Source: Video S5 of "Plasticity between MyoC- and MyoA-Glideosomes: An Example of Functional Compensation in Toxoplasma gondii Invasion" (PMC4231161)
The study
The authors tag, delete or deplete proteins of the glideosome, the actomyosin machinery under the parasite surface, and test the effects on intracellular growth, egress from host cells, gliding and invasion. Two of these proteins are the gliding-associated proteins GAP45 and GAP80.

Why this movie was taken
It is the minus-ATc half of a pair (the other half is Video S6, plus ATc). In these tachyzoites (GAP45-iKO/GAP80-KO) the GAP80 gene is deleted and GAP45 is under a Tet-inducible promoter, so that anhydrotetracycline (ATc) shuts GAP45 off. Here there is no ATc, so GAP45 is still made. Infected host cells (fibroblasts or Vero cells in this study; not stated for this movie) are stimulated with the calcium ionophore A23187; when it was added relative to the first frame is not stated. Single greyscale panel, no fluorescent marker. Printed clock in min:s, 00:00 to 20:00; the caption says two frames per second, which does not match the clock and frame count. Scale bar 10 µm.

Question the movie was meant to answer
How do parasites without GAP80 but with GAP45 respond to an egress stimulus?

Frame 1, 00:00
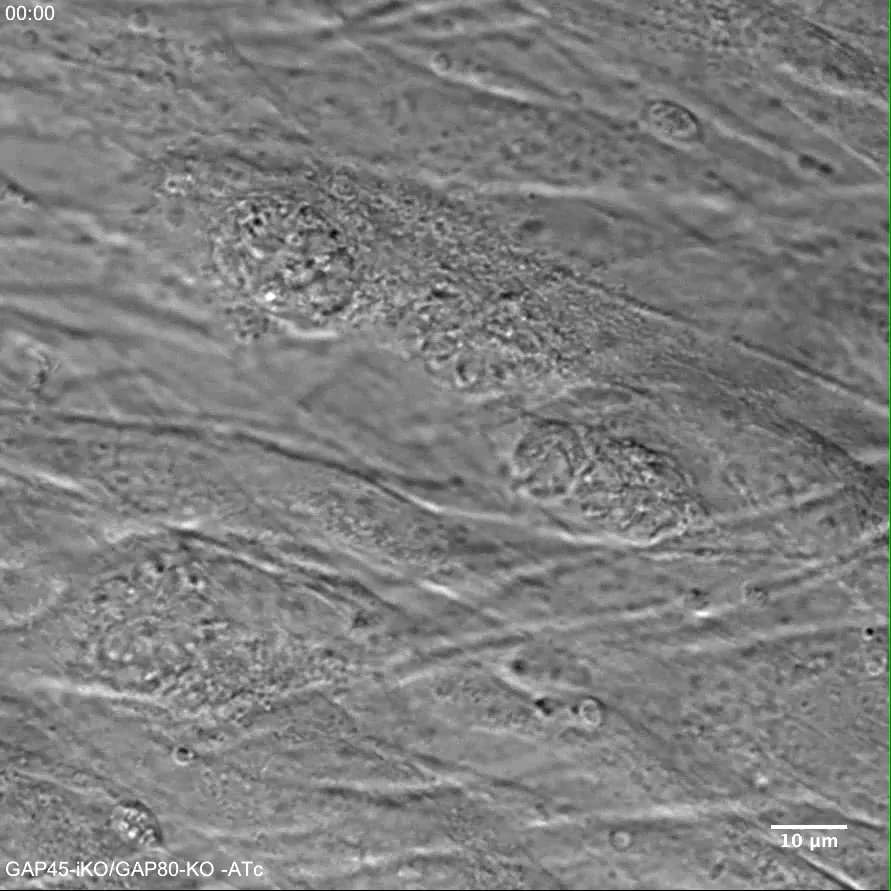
Toxoplasma tachyzoites are multiplying here inside parasitophorous vacuoles, membrane-bound compartments within long, spread host cells that look like fibroblasts. To leave, a tachyzoite normally responds to rising calcium by secreting micronemes, which release a perforin-like protein that damages the vacuole and host membranes and adhesins that grip surfaces. Calcium signalling also activates the glideosome, in which myosin pulls on actin coupled to those adhesins. From other work, GAP45 holds the MyoA motor between the plasma membrane and the inner membrane complex along the parasite, while GAP80, a related protein, belongs to a MyoC motor concentrated at the basal end. A23187 bypasses upstream cues by raising calcium directly, so this movie asks whether GAP45 alone supports egress when GAP80 is absent.

At 00:00 the parasites still appear intracellular. Several vacuoles are crowded, the clearest rounded one nearly 20 µm across, so these parasites have invaded and probably been through several rounds of division without GAP80. Curved parasite outlines remain packed together, the host cells stay flat and extended, and no tachyzoites are clearly dispersing. One frame cannot show whether calcium has already risen or parasites have begun moving inside their vacuoles, particularly as the time of ionophore addition is unknown.

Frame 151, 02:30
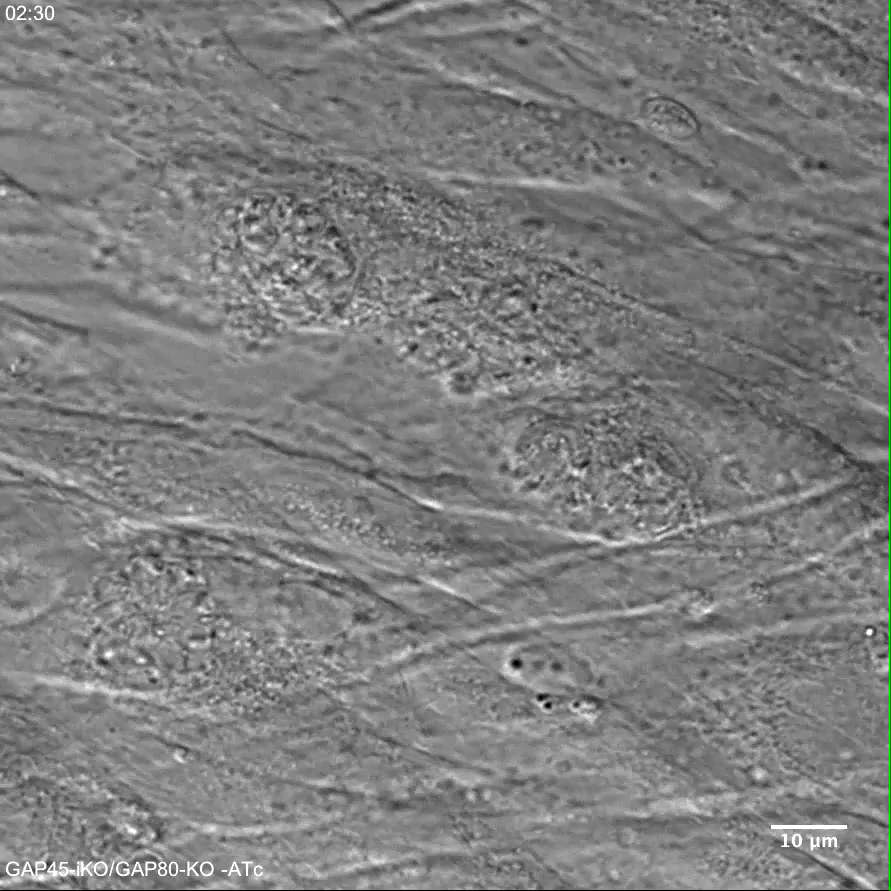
The tachyzoites have not left their host cells by 02:30, but the first of them are now stirring. The earliest change is at the central vacuole: a dark spot at its lower edge at about 02:18 becomes a rounded body roughly 3 µm across that bulges beyond the edge by 02:27-02:30. It is probably a parasite seen end-on pushing against the vacuole and host membranes, though a host membrane bleb could look similar. In the elongated vacuole below the centre, the two neighbouring groups of curved parasites keep their arrangement until about 02:06, and then the division between them blurs. This could be early calcium-triggered motility, with parasites twisting against each other before the vacuole opens, but some focal drift may contribute.

The other large vacuoles keep their shape and the host cells remain flat and extended, so nothing yet shows that perforin-like protein has opened the membranes. This wait does not suggest a defect: in other work, ionophore-induced egress often takes a few minutes, and the time of addition is unknown here.

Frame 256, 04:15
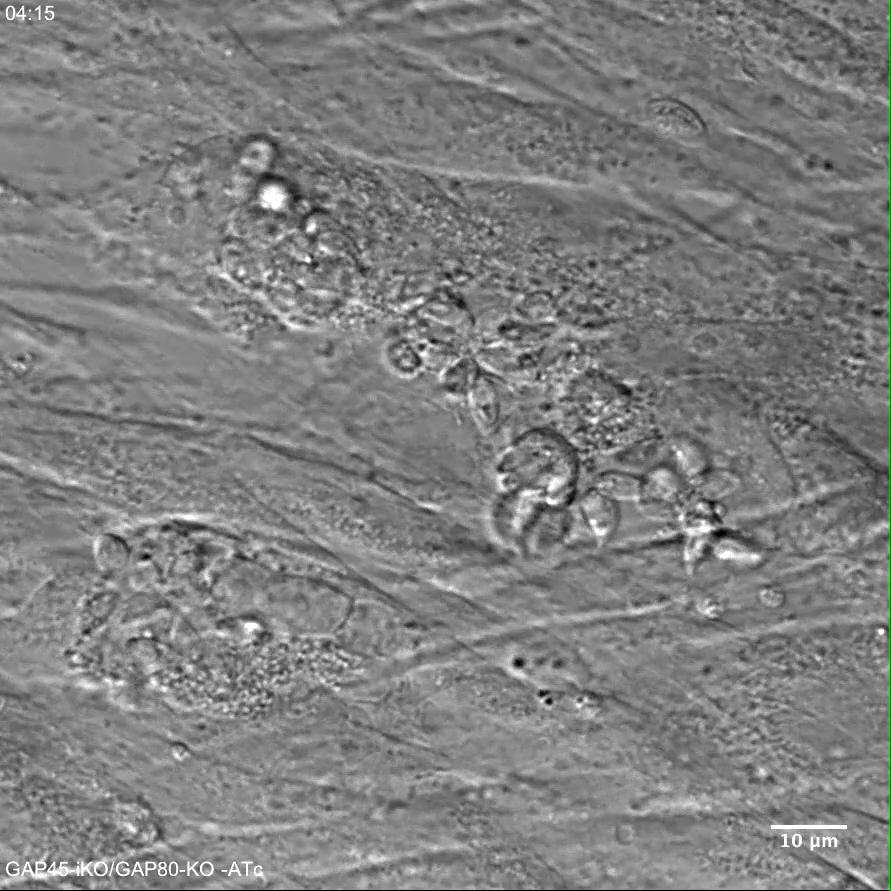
The tachyzoites are now breaking out, one vacuole after another, so parasites lacking GAP80 but making GAP45 can respond to calcium. The central vacuole bulges first: the rounded body at its edge grows to nearly 4 µm by 02:42 and a second rounded cluster appears beside it by 02:48, but these stay close. The vacuole below it is the first to burst fully: its parasites rearrange from 02:42, separate by 03:06, and by 03:21 several teardrop-shaped cells lie beyond its former edge. The lower-left vacuole visibly reorganises from about 03:39. In the upper-left vacuole, parasites shift from about 03:57, and by 04:15 two of them stand raised out of focus over its upper edge. This makes the stirring at 02:30 more likely to have been early motility.

Perforin-like protein has probably opened the vacuole membranes, with GAP45-anchored MyoA pushing the parasites apart. The host cytoplasm turns coarsely granular and a nucleus-like outline sharpens beside the lower-left vacuole, suggesting host damage, although ionophore itself could contribute.

After the initial burst, the first parasites to emerge move little and stay clustered near a rounded clump. Host remnants may be holding them, or their motility may be weak; this movie alone cannot tell.

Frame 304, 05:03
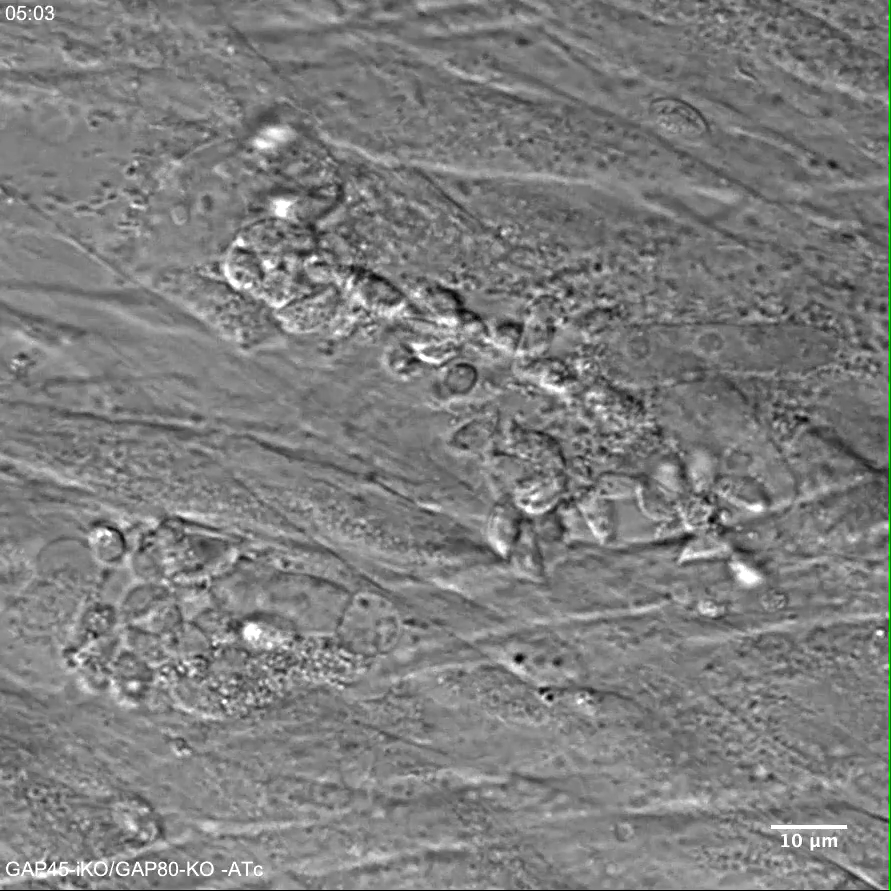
The upper-left vacuole is now releasing tachyzoites, and they are leaving in short steps rather than gliding freely away. Of the two raised over its upper edge, the outer one moves about 3 µm farther out between 04:09 and 04:33 and then stops, still out of focus. Between about 04:24 and 04:30 another parasite appears in the gap between this vacuole and the central group, then barely advances for nearly 20 s. By 05:03 the two groups are linked by a chain of cells. Another curved parasite emerges along the vacuole's upper edge from 04:39, while many siblings stay packed in a rounded cluster. Such stop-start movement would fit brief pushes by GAP45-anchored MyoA, interrupted when adhesins lose traction or host debris blocks the way.

The parasites released earlier also reposition: the curved clump below loosens, and its cells fan outward but remain close. In the lower-left vacuole the parasites round apart from one another, and from about 04:21 one stands raised out of focus at the edge of the host nucleus, so this vacuole is probably opening too. A large host nucleus with nucleoli also stands out more clearly beside the parasites emerging from the upper-left vacuole, consistent with damaged cytoplasm, though focus could contribute. So far, egress without GAP80 is progressing, but dispersal is limited.

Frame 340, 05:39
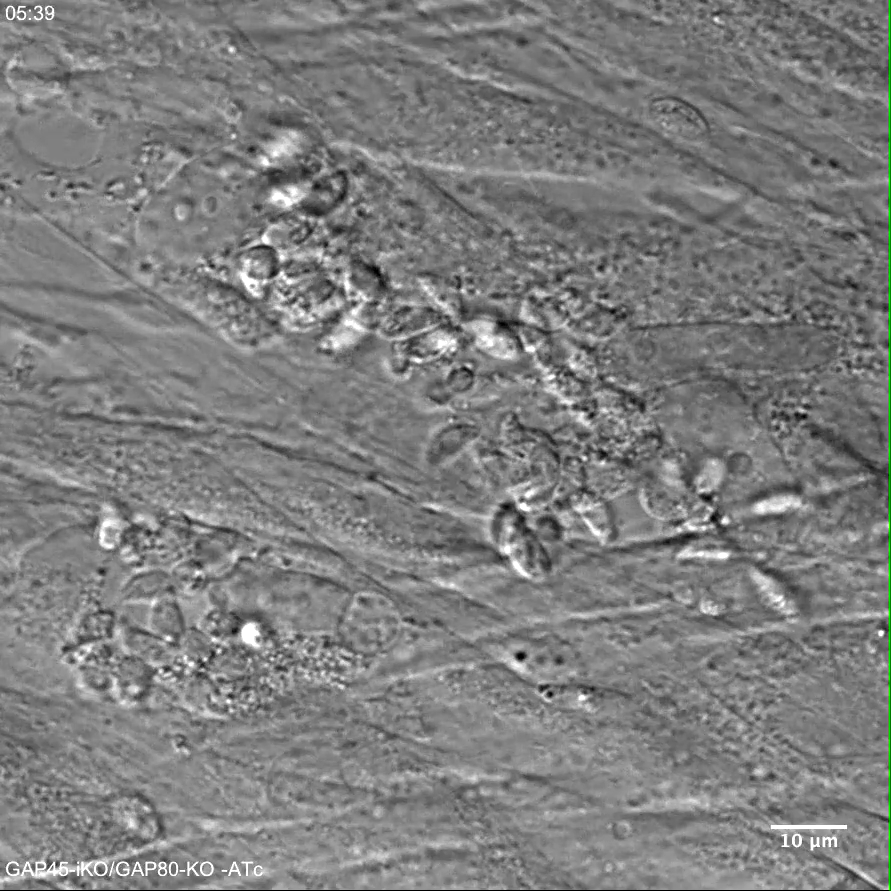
The released tachyzoites are starting to separate individually, but slowly. At the outer edge of the first vacuole to burst, two parasites stretch out from the clump as slender cells and end about 4-5 µm farther away, moving mostly after 05:21. That averages little more than 0.1 µm/s, against the roughly 1-3 µm/s usual for gliding in other work, and some of it may be tilting onto the substrate. GAP45-anchored MyoA could supply the push, with poor traction or debris limiting it.

The upper-left vacuole keeps emptying: one parasite pushes out of its lower edge from about 05:15 and then swings sideways by 05:39, as if still held at one end. Cells in the connecting chain also reorient. In the lower-left group, the parasite raised at the edge of the host nucleus sweeps out over the nucleus at about 05:21 and is compact again by 05:27, while its siblings mainly reshuffle in place.

Smooth, pale bulges enlarge beside the lower-left group and appear near the upper-left host cell. They are probably host membrane blebs, caused by parasite damage, calcium overload from ionophore, or both.

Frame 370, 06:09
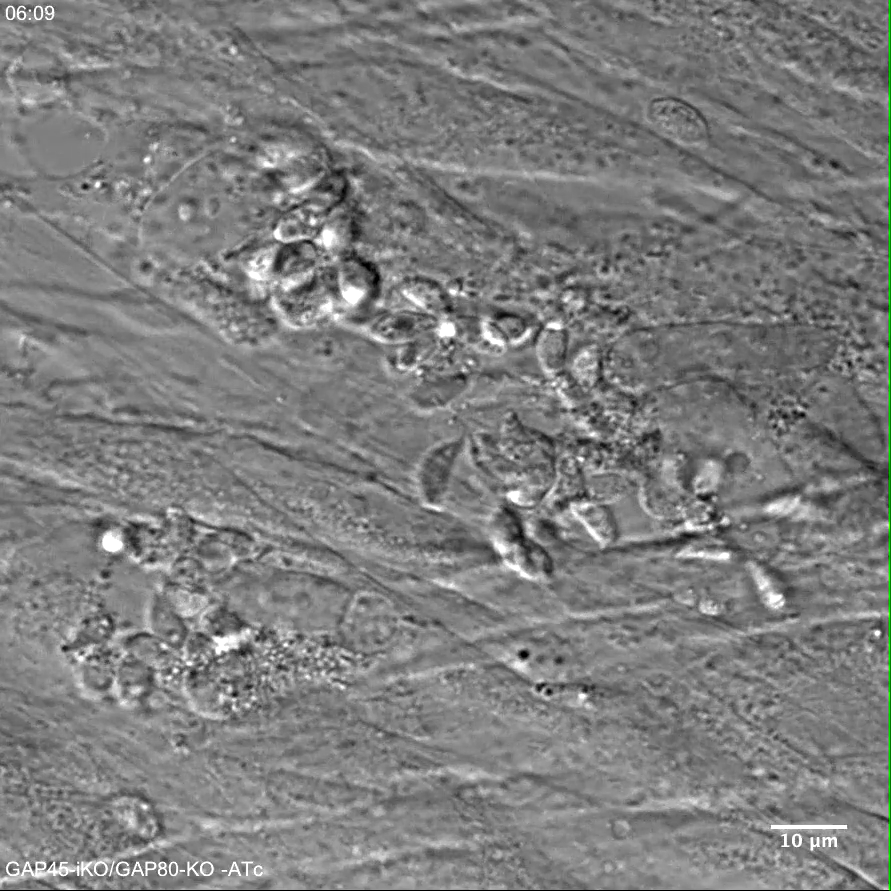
The released tachyzoites are now mostly settling and reorienting rather than travelling. Beside the first vacuole to burst, one parasite pivots and lengthens into a pointed crescent, shifting about 4 µm mainly before 06:00 and then nearly stopping, with one tip still close to the clump. A neighbour seen almost end-on flattens into a long, faint profile, probably lying down on the host surface. These turns support tilting as part of the earlier apparent elongation. GAP45-anchored MyoA could drive them, but a tethered or passively settling cell could look similar.

The connecting chain extends: from about 05:48 two oval parasites become distinct beside the host nucleus, where granular debris lay, although focus may help reveal them. The parasite that had swung out of the upper-left vacuole draws back against its siblings, so it has not broken free. In the lower-left group, one parasite turns outward and stretches past the vacuole's upper edge from about 05:45, then rises out of focus by 06:09, while the rest reshuffle in place. The outermost parasites rotate slightly without gliding away. Vacuole opening therefore still outpaces dispersal.

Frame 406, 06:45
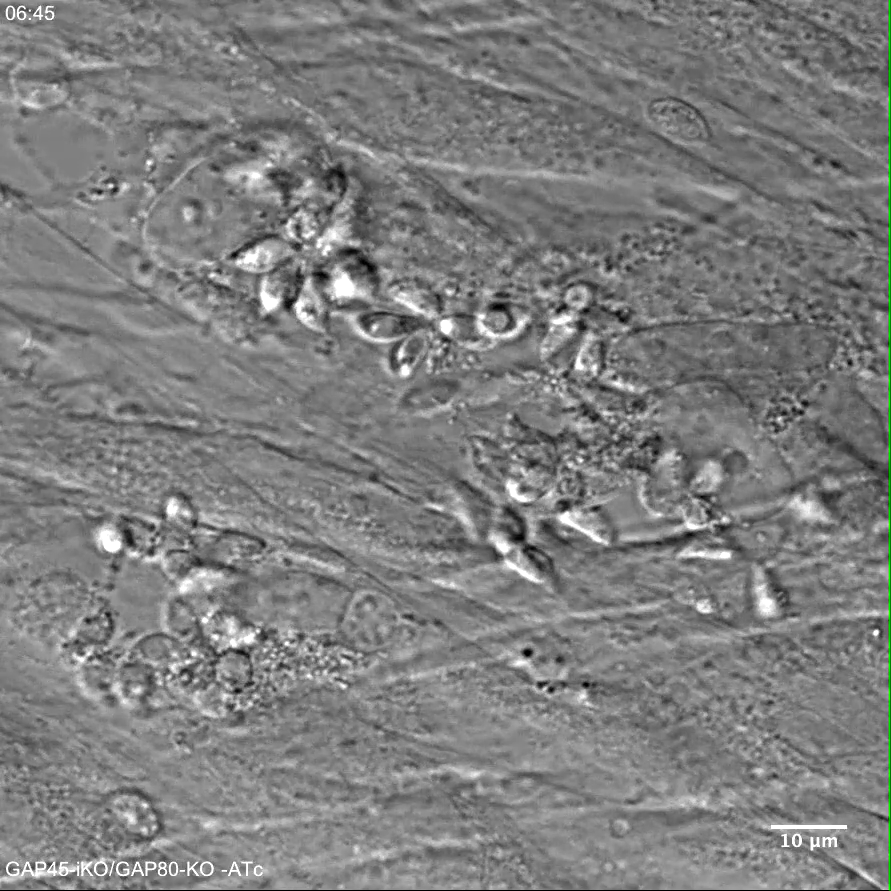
The upper-left tachyzoites are now opening out into a rosette rather than scattering. Until about 06:21 they stay packed, then by 06:45 several teardrop-shaped bodies splay toward the vacuole's lower side, narrow ends outward and inner ends meeting at a common point. In other work, sister parasites are joined at their basal ends to a central residual body, with apical ends outward (PMC6372287), so a persisting basal link, or sticky vacuole remnants, could be holding them. The connecting chain shows a similar fan around granular material, and beside the host nucleus one parasite tips from rounded to teardrop-shaped after 06:33 while touching its neighbour. Tethering therefore looks a likelier brake than before, though weak motility remains possible.

The crescent beside the first vacuole to burst swings between about 06:21 and 06:27, its lower end moving roughly 4 µm back alongside the clump. Such a quick swing suggests active force, probably GAP45-anchored MyoA, rather than passive settling. Above the lower-left vacuole, one parasite rises into view by about 06:36 and starts to swing on its base, so release there is continuing.

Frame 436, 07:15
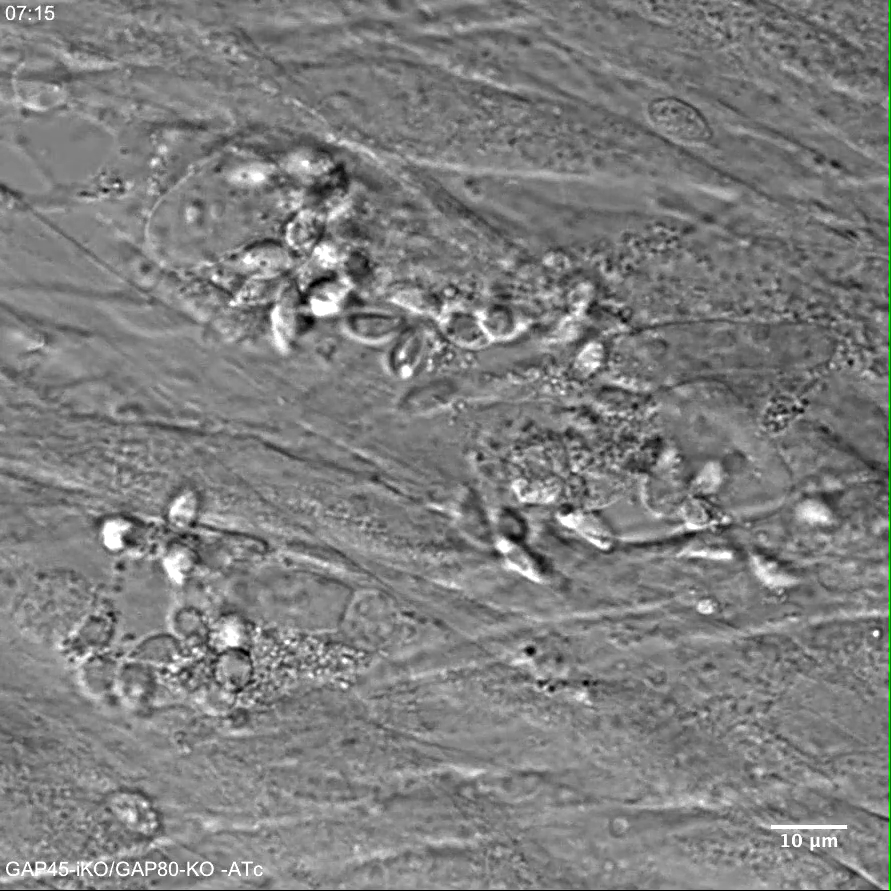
The tachyzoites are still active but keep pivoting around shared attachment points instead of gliding away. In the upper-left rosette, the outer bodies fold together by 07:00. One then appears rounded and nearly end-on at about 07:06 before stretching out as a slender cell by 07:15, while its siblings stay pressed against the vacuole. Repeated swings about the same centre, in different directions, suggest motor force working against a tether rather than simple settling. GAP45-anchored MyoA probably supplies that force, with a residual-body link or sticky membrane as the hold.

Above the lower-left vacuole, a parasite lying against the host nucleus swings outward around 07:00, leaving four cells converging in a cross. This strengthens the case that this vacuole is releasing parasites. The far-right straggler tips about 3 µm late in the interval without travelling on, and the connecting chain mostly holds its place. Without a GAP80-positive control, this tethering cannot be blamed on GAP80 loss.

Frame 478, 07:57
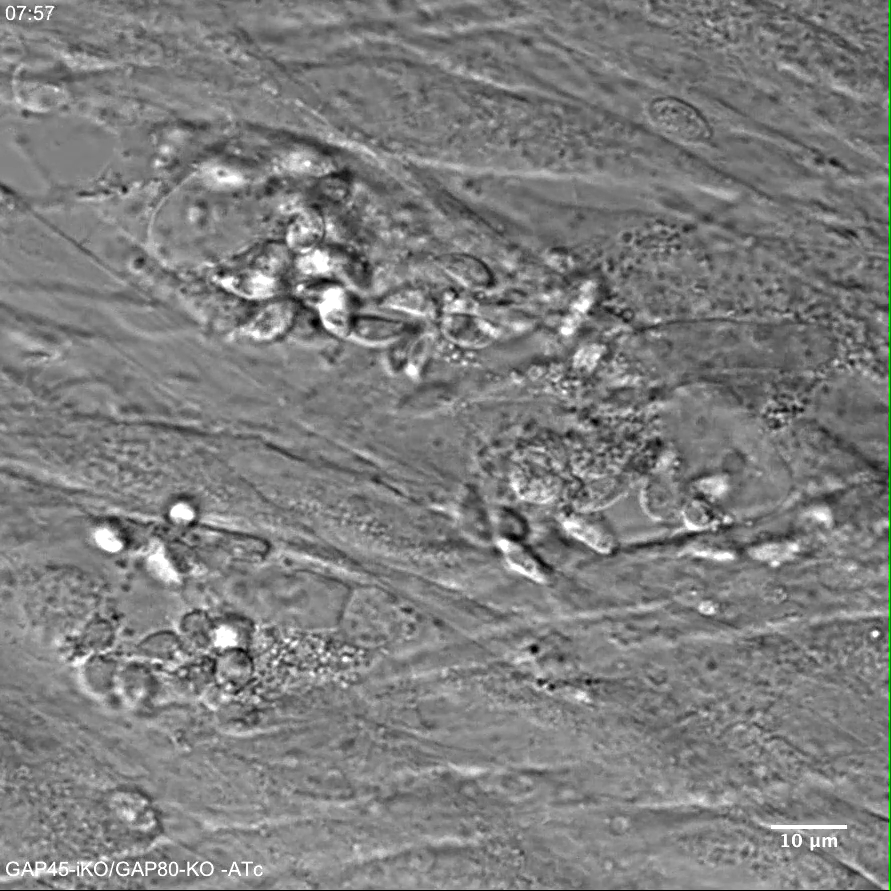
The tachyzoites are still generating force without dispersing, and one now turns repeatedly on its base. In the upper-left rosette, the slender outer cell folds sideways against its siblings by 07:30, splays out again as a teardrop by 07:42, then tilts toward the host nucleus by 07:57, its inner end staying near the same centre. Passing through the same postures on a fixed base strengthens the tether reading and is hard to explain by settling; GAP45-anchored MyoA is the probable driver.

One cell in the connecting chain moves much faster: between 07:27 and 07:33 a parasite seen end-on near the granular material streaks out about 6 µm and comes to rest as an oval on the chain's upper side. At about 1 µm/s this is within normal gliding speeds, so weak motility would not explain the poor dispersal of every cell. It then shifts only a little and flattens beside the chain.

Above the lower-left vacuole, one parasite tips from oval to end-on while its neighbour lengthens. The far-right straggler lies flatter without travelling on.

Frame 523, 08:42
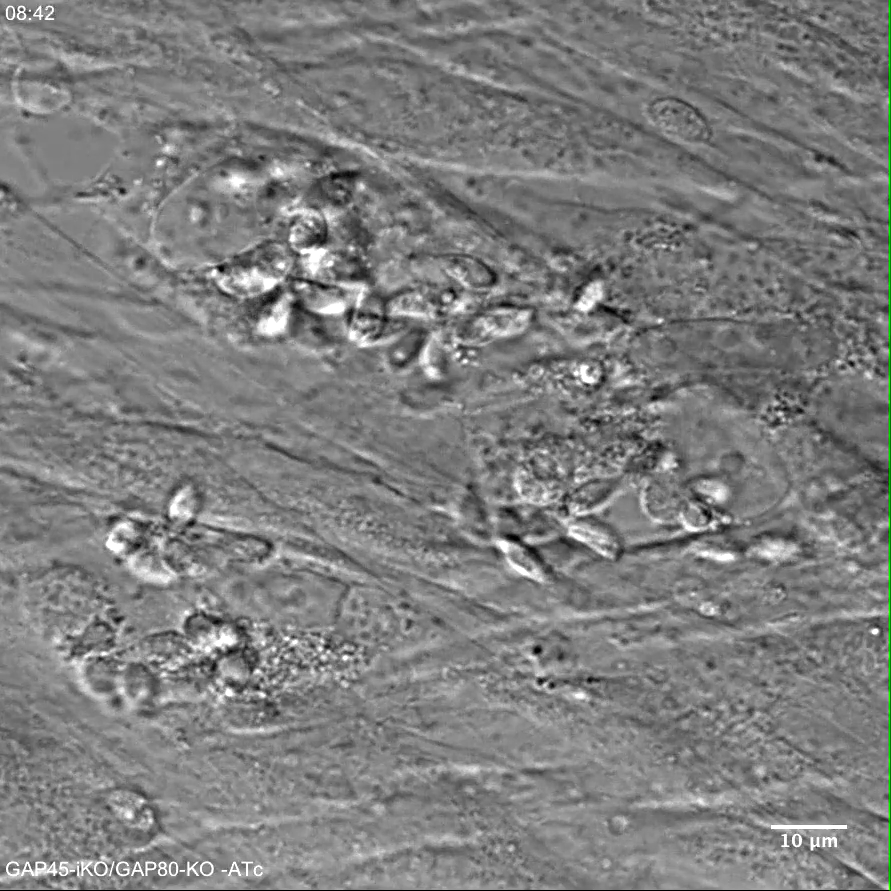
The tachyzoites are still turning in place rather than gliding away, and the rosette's lower parasite now repeats the same circuit. It points downward by 08:03, to the side by 08:12-08:21, shortens to nearly end-on at 08:24, points downward again by 08:33, and lies to the side and then foreshortened by 08:42. The order stays the same, about 30 s per round, so it is more likely circling one way on its inner end than rocking back and forth. Force, probably from GAP45-anchored MyoA, is therefore acting steadily against a basal link or sticky remnant. Beside it, the brightest cell thins from about 08:12, and a parasite seen nearly end-on occupies its outer side by 08:27; the cells overlap too closely to be sure it is the same one.

In the connecting chain, an oval parasite extends outward into a long teardrop mainly by 08:21, its tip reaching several micrometres farther, then stalls with its inner end near the granular centre. Above the lower-left vacuole, an end-on cell lengthens into a teardrop by 08:12 and leans slowly across to the opposite side by 08:45. The parasites at the first vacuole to burst mostly hold position, so activity persists without dispersal.

